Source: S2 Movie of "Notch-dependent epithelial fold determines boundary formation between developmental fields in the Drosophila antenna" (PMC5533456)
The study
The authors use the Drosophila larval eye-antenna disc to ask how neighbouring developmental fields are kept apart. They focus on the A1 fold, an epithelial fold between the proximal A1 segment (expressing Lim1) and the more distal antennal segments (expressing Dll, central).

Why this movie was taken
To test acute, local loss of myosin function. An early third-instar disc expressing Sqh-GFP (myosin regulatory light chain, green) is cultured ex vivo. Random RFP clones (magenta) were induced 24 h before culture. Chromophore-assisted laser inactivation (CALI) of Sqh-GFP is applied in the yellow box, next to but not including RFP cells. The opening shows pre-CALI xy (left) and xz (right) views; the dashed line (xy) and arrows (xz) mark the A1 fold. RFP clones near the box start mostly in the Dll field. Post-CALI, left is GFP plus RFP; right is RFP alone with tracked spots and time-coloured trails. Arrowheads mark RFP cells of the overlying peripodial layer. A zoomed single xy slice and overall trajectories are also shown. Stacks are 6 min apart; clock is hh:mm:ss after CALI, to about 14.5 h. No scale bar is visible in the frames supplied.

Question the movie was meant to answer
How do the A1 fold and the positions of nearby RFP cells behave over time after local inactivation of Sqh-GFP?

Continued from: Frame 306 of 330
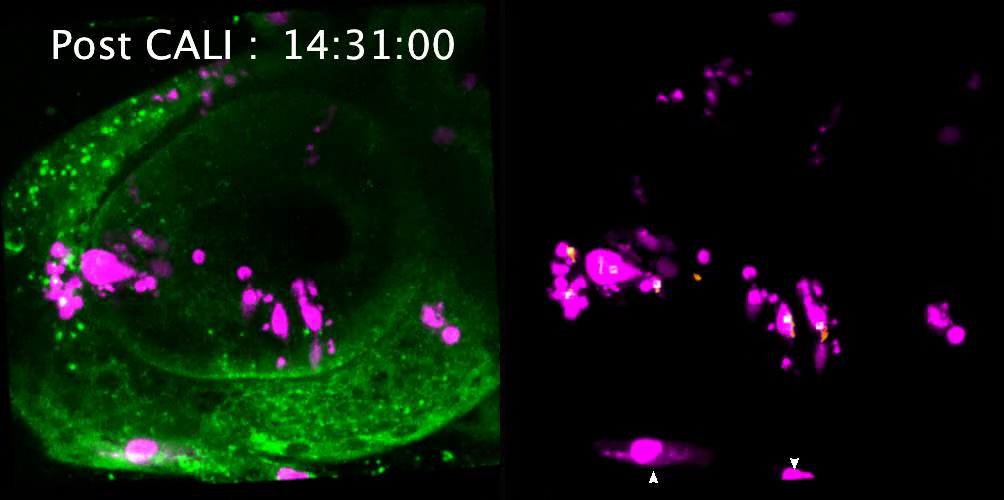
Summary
The antennal disc is an epithelial sac in which the A1 fold encircles the Dll field. Its cells are lined with myosin II (Sqh-GFP), whose tension probably helps keep the furrow bent and neighbouring fields apart. Before CALI, the fold beside the box carried nearly as much Sqh-GFP as the untreated flank, and the RFP cells near it lay mostly just inside. After about 2.5 h of CALI that stretch kept about a third of the untreated flank's signal, recovering partly within two hours, but no cell had crossed. For about four hours the tracked cells jostled on the inner side. Between 4 and 6 h two of them straddled the fold line and ended about half a nuclear width beyond it, while the myosin edge faded out before reaching the cluster. They stayed outside, advanced to about one nuclear width mostly between 8:30 and 10:30, and finished in an outer knot separated from a teardrop-shaped cell that stayed on the Dll side to 14:31. Along the untreated flank, RFP cells approached the fold but stayed inside. Fragmentation, probably death, occurred both near and away from the CALI site.

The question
After local inactivation, the fold lost a clear myosin edge beside the box, and two of the seven tracked cells, both next to it, moved across the mapped fold and did not return; the other five, including both on the untreated flank, did not cross. Frames 1 and 128 show the local myosin loss, frames 182–196 the fading edge, the trajectory view before frame 231 the first crossing, and the closing map (frames 307–330) the final outcome. In the companion movie without CALI, four tracked cells stayed inside over about 10 h, and its legend reports no crossing among 13 cells in six discs. Together these support a local requirement for myosin. General drift is unlikely, because the untreated-flank cells did not shift with the crossers. Limits remain: one treated disc, no fate markers and no post-CALI cross-section. Bleaching mimics myosin loss, the line is drawn through a stretch with no visible edge, and some knot bodies may be debris. Flattening of the fold is therefore inferred.

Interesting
1. Along the untreated flank, RFP bodies move to the fold and withdraw, leaving faint processes. Nuclei probably travel within tethered cells, as nuclei do in the wing disc around mitosis (PMC7342018), so body position may misstate where a cell belongs. Moderately confident; label membranes and nuclei together and follow them in cross-section.

2. RFP cells break into round bodies beside the box, but also in the Dll field, along the untreated flank and in A1 tissue far away. Similar pieces, and scattered Sqh-GFP blobs, appear in the companion disc without CALI, so culture or imaging stress is likely part of the cause. Fairly confident of fragmentation, not of its cause; use a caspase reporter with discs irradiated without Sqh-GFP, and block apoptosis to see whether crossing persists.

3. By 14:31 the outer myosin mesh looks less filamentous, yet a thin edge persists along the untreated fold and a dark cleft sharpens on the other flank. The fold may retain a more stable actomyosin pool, as reported for forming compartment boundaries (PMC10022687), or may be deepening. Low confidence, because depth and bleaching changed; compare Sqh-GFP turnover at and away from the fold by photobleaching recovery, with cross-sections over time.

